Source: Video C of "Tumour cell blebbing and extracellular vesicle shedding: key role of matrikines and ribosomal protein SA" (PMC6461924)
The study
The authors treat cultured human tumour cells with elastin degradation products (EDPs), a mixture of soluble peptides obtained by hydrolysis of purified bovine elastin, average molecular weight 75 kDa. They examine how these matrix fragments affect tumour cell shape and behaviour, and which receptor and signals are involved.

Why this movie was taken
It is part of the basic description of the response to EDPs, here as a wide field with many cells. The cells are HT-1080, a human fibrosarcoma line, filmed live in a culture dish in the presence of EDPs (50 µg/mL in the paper's live imaging, on a heated stage with 5% CO2). The image is a single greyscale panel that looks like phase contrast; no fluorescent marker is shown, so brightness does not report a particular protein. There are 151 frames. No clock or scale bar is visible in the frames supplied, and the frame interval is not stated for this file. There is no untreated control in the same view.

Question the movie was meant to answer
What, if anything, happens to the shape, surface and behaviour of HT-1080 cells over time in the presence of EDPs, and do all cells in the field behave alike?

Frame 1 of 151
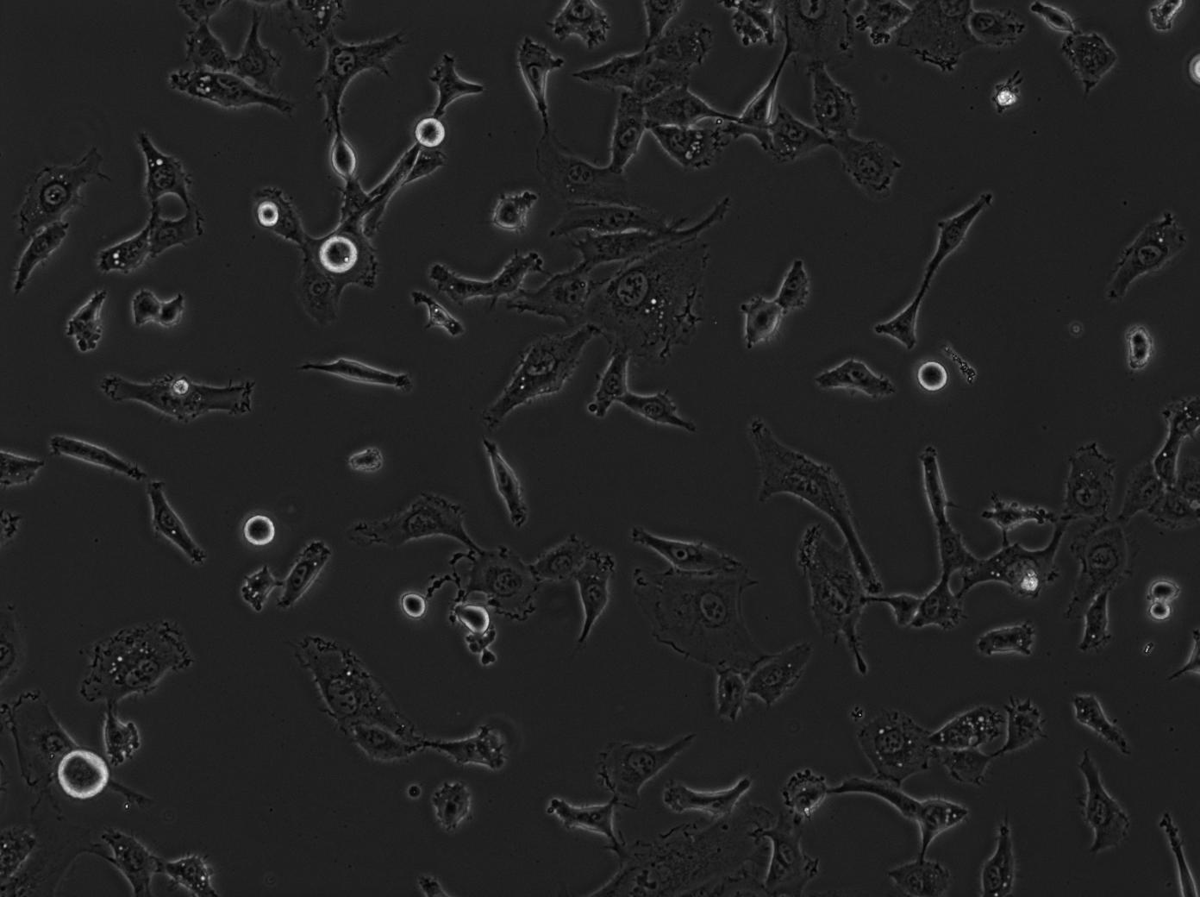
HT-1080 fibrosarcoma cells normally crawl as mesenchymal cells: Rac- and Arp2/3-driven actin pushes out the leading edge, integrin adhesions grip the dish, and Rho/ROCK-driven myosin contraction pulls up the rear. In other work, these cells can shift toward rounded, blebbing, contractility-driven movement when adhesion or protease activity falls. Elastin peptides, which matrix breakdown releases around tumours, are sensed in other cells by the elastin receptor complex, αvβ3 integrin or galectin-3. The experiment asks whether such a signal resets this balance of protrusion, adhesion and contraction.

At the start most cells are attached and polarised but already varied. Some are slender spindles, some are drawn out between two gripping ends, and a few are broad, thin sheets with visible nuclei, so adhesion and tension differ from cell to cell. Many margins are finely ragged or knobbly, especially at cell tips, which could be ruffles, small blebs or retraction remnants; a still image cannot separate them. Scattered phase-bright spheres are rounded, weakly attached cells, either mitotic, dying or contracted, and one cluster with beaded fragments may be dying. Because the time since EDP addition is unknown and there is no untreated field, this mixture serves as the starting reference and cannot be credited to EDPs.

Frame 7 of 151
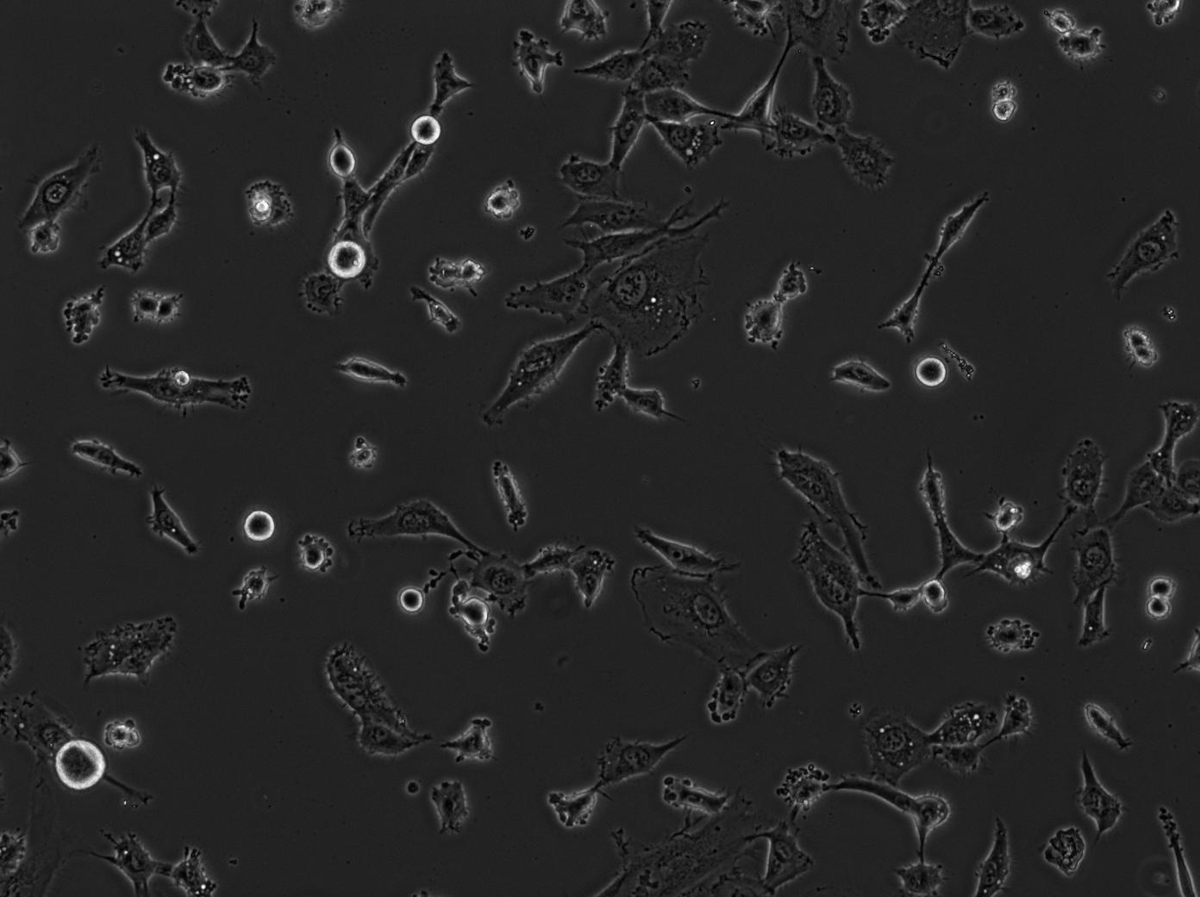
Many cells are contracting: they pull in their extended ends faster than they protrude new ones, so tension is beating adhesion. Several spindles shorten while still attached. Beside the central spread group, an elongated cell draws its two ends together over a few frames and becomes a compact, knobbly body. The long-tailed cell near the upper cluster retracts its tail, and a touching pair separates, one partner rounding up as it leaves. Knobs now stud many contracting cells and change from frame to frame, so at least part of the earlier raggedness was blebbing.

Blebs form when pressure from actomyosin contraction lifts membrane off the cortex. Probably Rho/ROCK–myosin activity has risen, adhesions have weakened, or both; the movie cannot tell which.

The response is uneven: broad flat cells and several bridged groups stay spread, and the smooth bright spheres barely change. Early apoptosis or handling and imaging stress could also cause rounding and blebbing, so attribution to EDPs remains open.

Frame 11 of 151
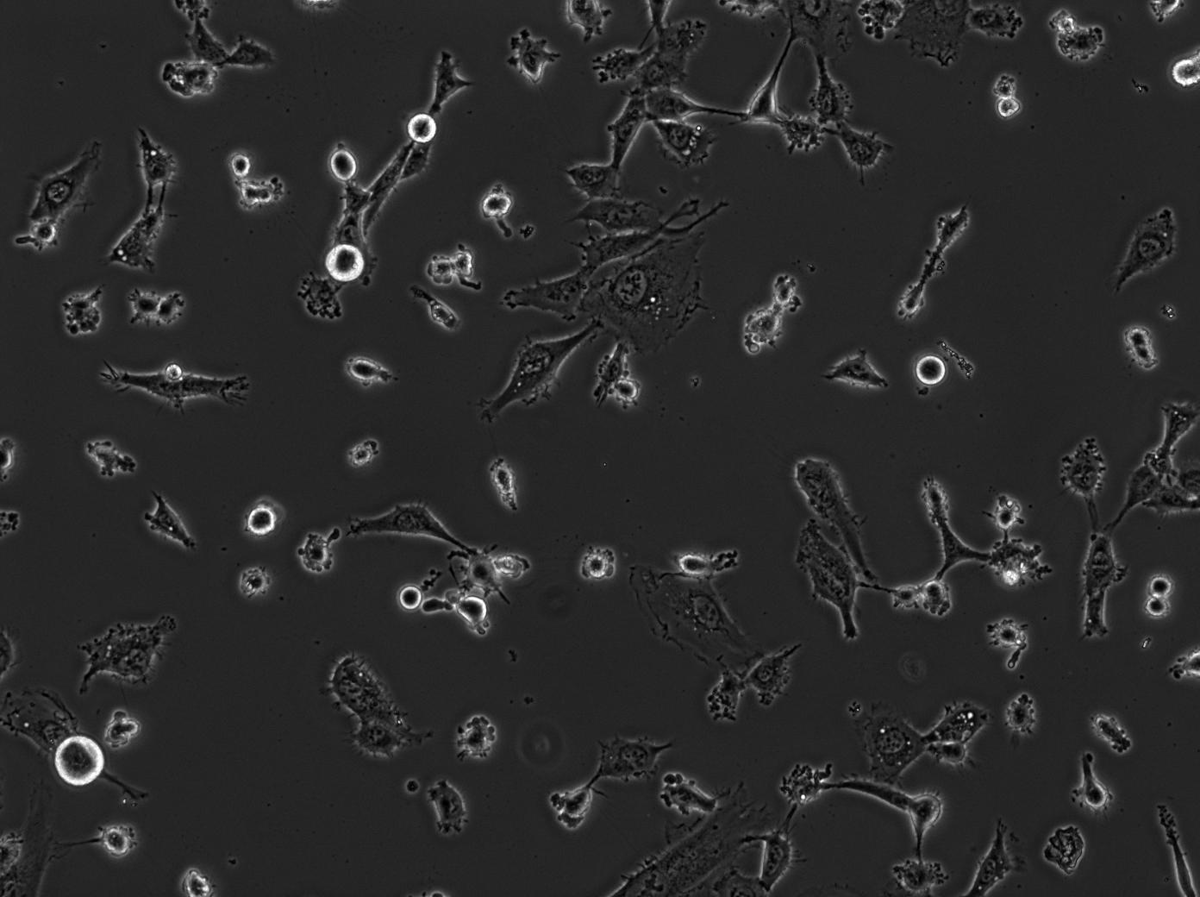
The contraction spreads to cells that were still stretched. Next to the spread cell at lower centre, the end cell of a bridged chain breaks contact first, then rounds over the next few frames into a compact body ringed with blebs. Near the large central cell, an attached spindle rounds up beside its neighbour, and a bridged cell on the right shrinks to a knobbly body joined to its partner by a thin strand. Rounding after contact is lost fits myosin tension pulling in a cell once its anchorage gives way.

Some small rounded cells now push out one larger lobe instead of many knobs. One lobe grows and is then drawn back, so its cortex probably re-forms and contracts, as in living blebbing cells; this argues against simple terminal breakdown, though early apoptosis remains possible. Little net travel accompanies it. One smooth sphere gains a faint irregular fringe, so not all spheres are inert. The broadest cells remain spread, probably because their adhesions hold better.

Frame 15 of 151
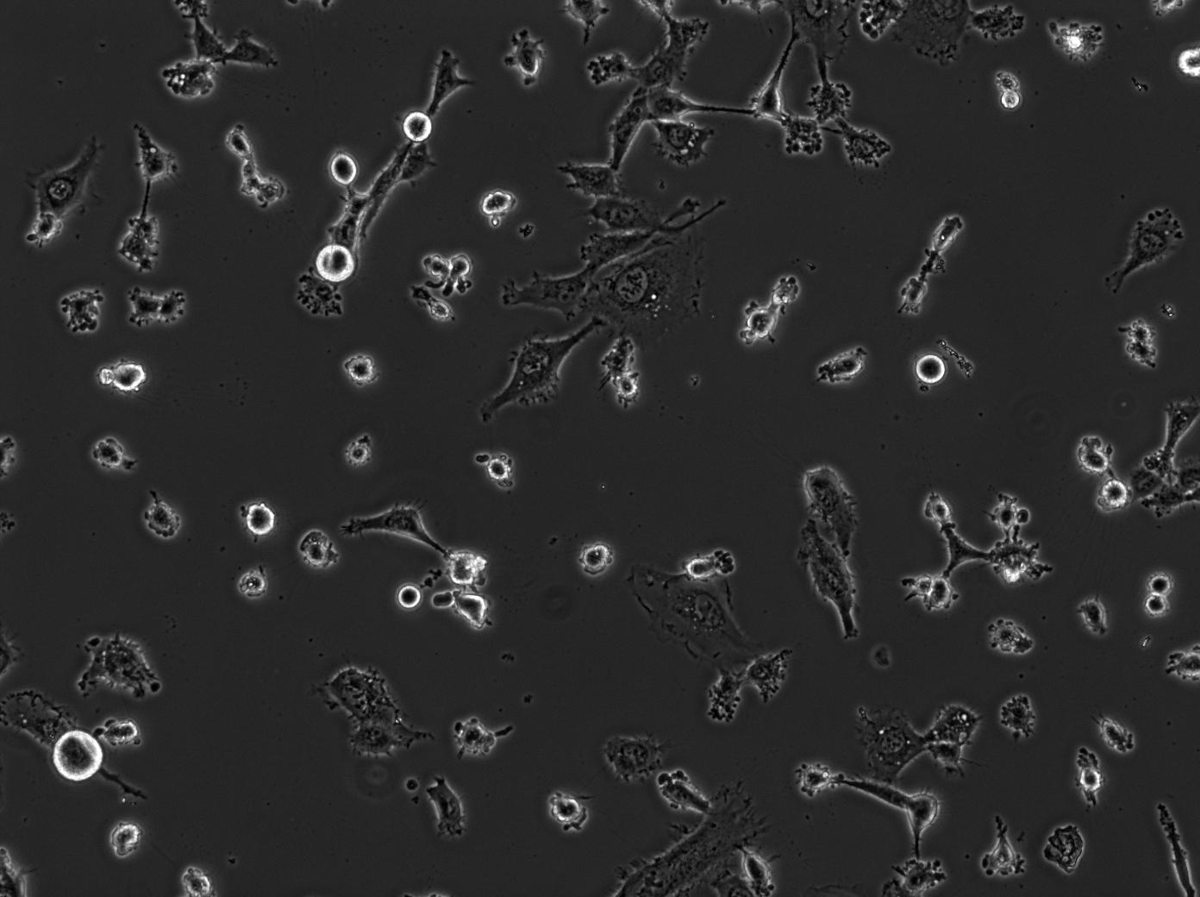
Adhesion failure now looks abrupt in some cells and gradual in others. The spindle on the left carrying a small sphere collapses within one frame interval into a compact bright body near one end, leaving a patch of tiny dots where its other end had gripped, probably membrane or adhesion remnants torn off in recoil. This suggests a stretched cell under tension whose last anchors gave way together. On the right, the lower cell of a bridged pair similarly snaps toward its partner and rounds. By contrast, a smaller spindle below the collapsed one draws in over all four intervals, blebbing as it shortens, so there myosin pull seems to outpace slower adhesion loss.

Contacts fail too: the thread from the elongated pair at right centre is lost by the last frame, and a pair at upper left is now joined by a thin strand.

One paired round cell extends a long curled lobe that is gone a frame later, so surface activity remains reversible. The broadest cells still hold, keeping the response uneven.

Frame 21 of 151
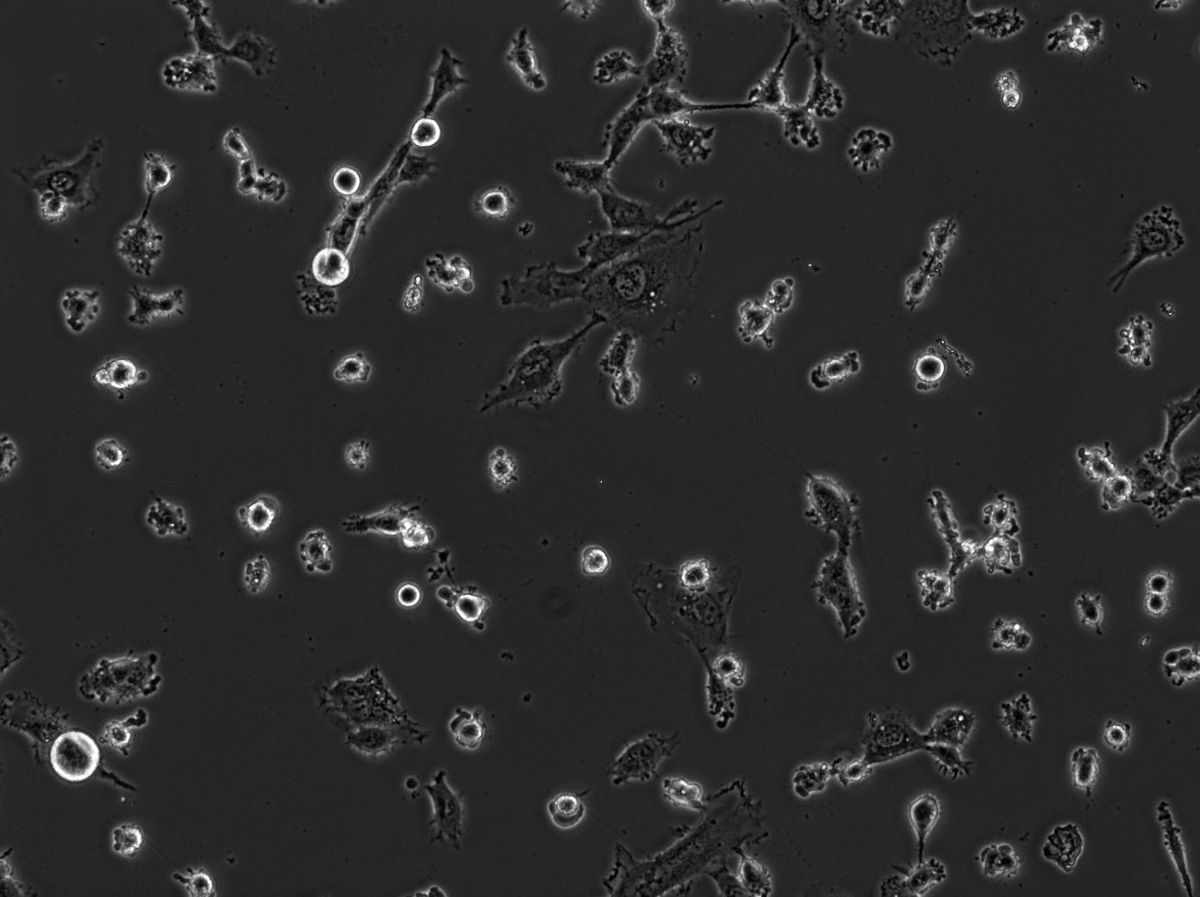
Tension is now breaking the links that held groups together, and some flatter cells are starting to give way. The long-tailed spindle left of centre snaps its tail back within the last interval, bringing the bright rounded cell at its end up against its body and leaving fragments behind. The contact between the two thus outlasted the anchorage to the dish. The curved cell bridging two neighbours at lower right likewise loses its bridge in one step, and part of it recoils into a teardrop still tethered below. The slender centre of the star-shaped group collapses, drawing its partners together, while an end cell leaves the upper-right cluster and rounds into a ring of blebs.

The broad cell at lower centre pulls in its lower margin, and the large bottom cell narrows with a ragged edge. The earlier resistance of broad cells therefore looks partly like delay, though the large central sheet still holds. Small round cells keep remodelling their blebs, so their cortex is probably still contractile; the movie cannot identify the trigger.

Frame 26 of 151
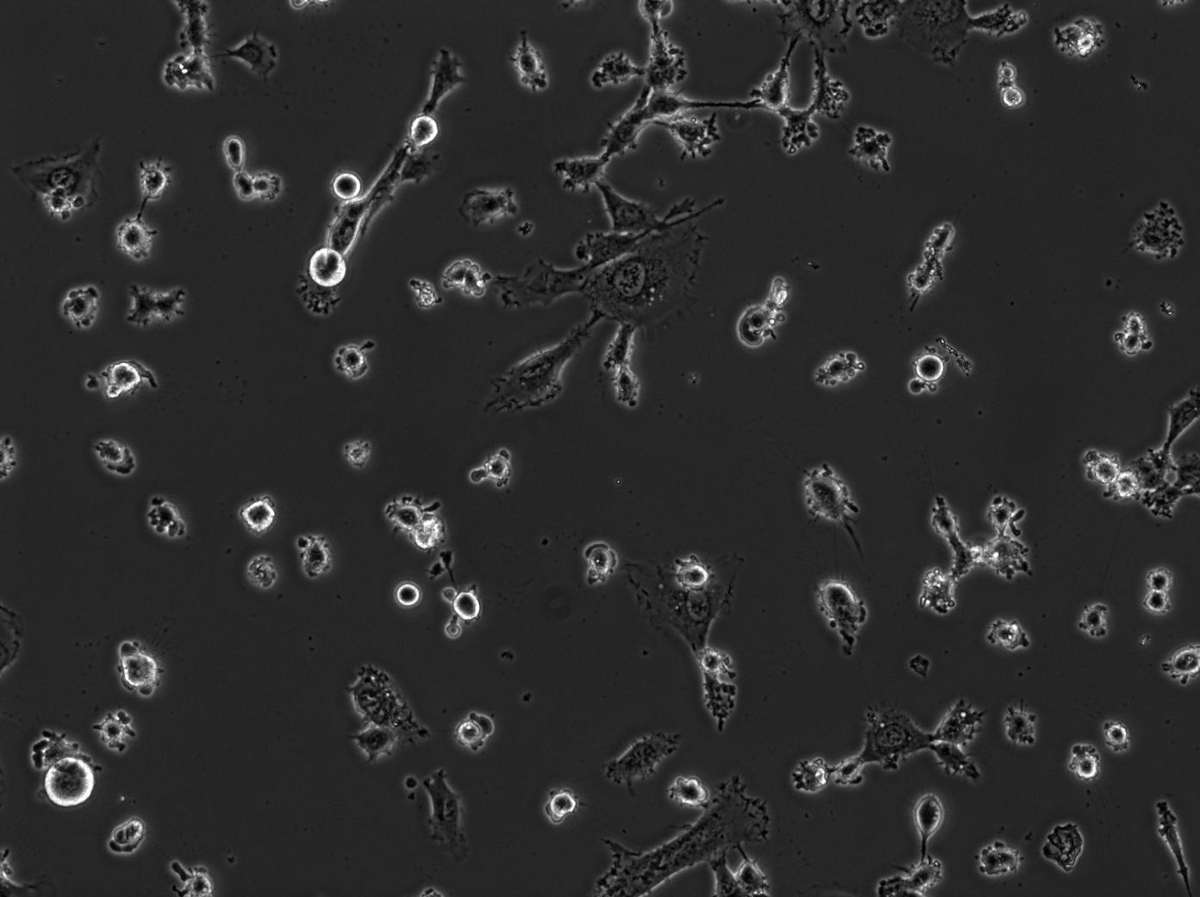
Contraction is now overtaking broader cells, by the same two routes seen in the spindles. At lower left, the flat cell beneath the giant sphere collapses within one interval. It loses its far tail and carries the sphere with it, so the sphere moves as attached cargo, and the cell's anchors probably failed together. The oval cell above it instead pulls in over about three intervals, becoming thick, phase-bright and ringed with blebs, as if myosin pull steadily outpaced adhesion.

The elongated pair at right centre parts in a single step; the upper cell keeps a thin trailing strand while both shorten. The tailed cell at far right also withdraws its tail and rounds into knobs.

Rounding is not strictly one-way. A bright round cell left of the central sheet flattens into a wider, ragged body, probably partly respreading, which argues against death in that cell. A formerly smooth sphere near the centre bulges a crescent-shaped bleb. The large central sheet still holds.

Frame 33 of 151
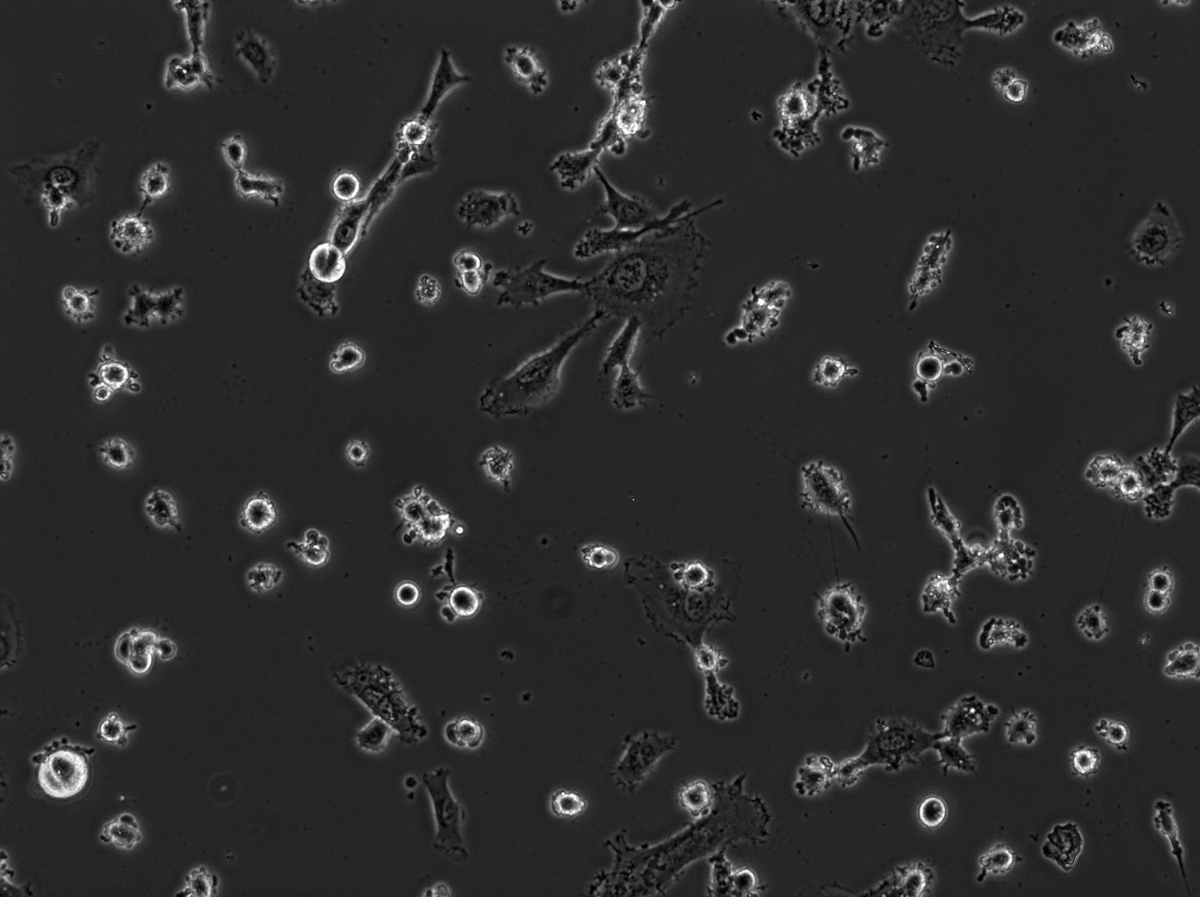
Tension breaks the longest remaining bridge, while several contracted cells reattach and flatten, so contraction looks more like a reversible state than an end point. In the upper group, a side cell under the bridge rounds first; one frame later the bridge itself is gone. Its left partners pack into a bright, blebbing mass, and the right-hand cells retract their stalks a few frames afterwards. That order fits loss of one anchor shifting load onto its neighbours, though each cell may simply be contracting on its own. The teardrop cell near the bottom likewise loses its tether and becomes a smooth sphere.

Meanwhile the knobby cell at far right thins into a smoother body with its interior visible, and the lower cell under the central sheet flattens. At lower left, the large cell paired with a small flat neighbour, which had slowly narrowed since the start, lengthens again under a fringe of blebs. Respreading needs working adhesion and probably renewed actin protrusion, so these cells are unlikely to be dying. The oval cell above the giant sphere has not recovered: it stays compact and keeps throwing out large lobes. The central sheet holds, and still little net travel occurs.

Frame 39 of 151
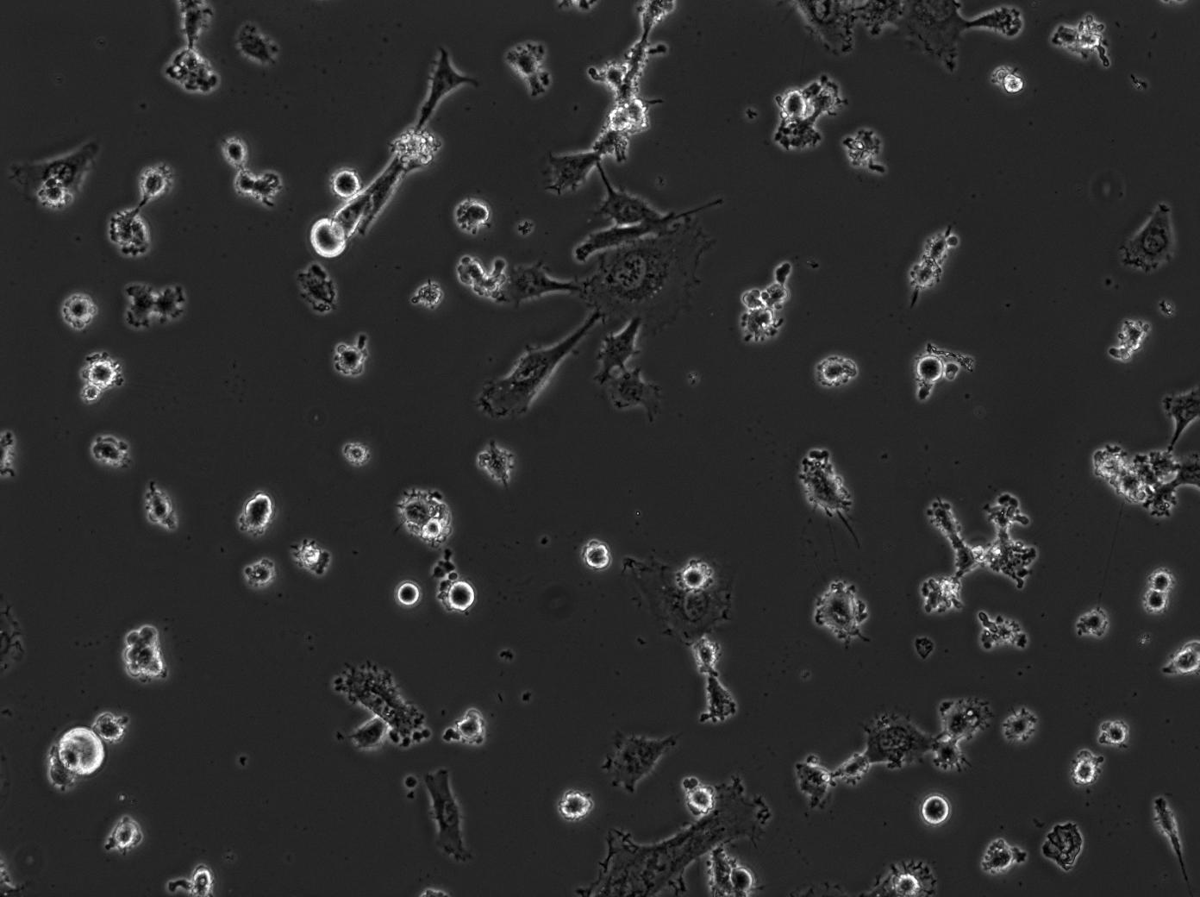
Blebbing cells keep remaking their surface while others contract or respread, so the field looks like a population of cells switching state out of step, not one collapsing together. The lobed cell above the giant sphere shows this best: its large blebs appear, shrink to a compact outline and return on another side, often within one interval, yet it barely moves. Its weak points in cortex attachment therefore shift around, and the cortex probably rebuilds and contracts each time. Without directional grip, such blebbing produces no travel.

The long upper-left chain parts from its lower end cell early in the interval: the chain and its sphere pull away, leaving a ragged cell still attached to the dish. The bright sphere higher in the chain breaks up over a few frames into a tight cluster of small bright beads, which could be extreme blebbing but also resembles apoptotic fragmentation. A flat cell left of the central sheet rounds abruptly midway. Conversely, the far-right cell settles into an angular, anchored shape, which needs working adhesions and probably actin protrusion, and the far-left cell stays spread beneath a bright companion that blebs throughout. The giant sphere shifts in the last step with its fringed partner, again like cargo. The central sheet holds.

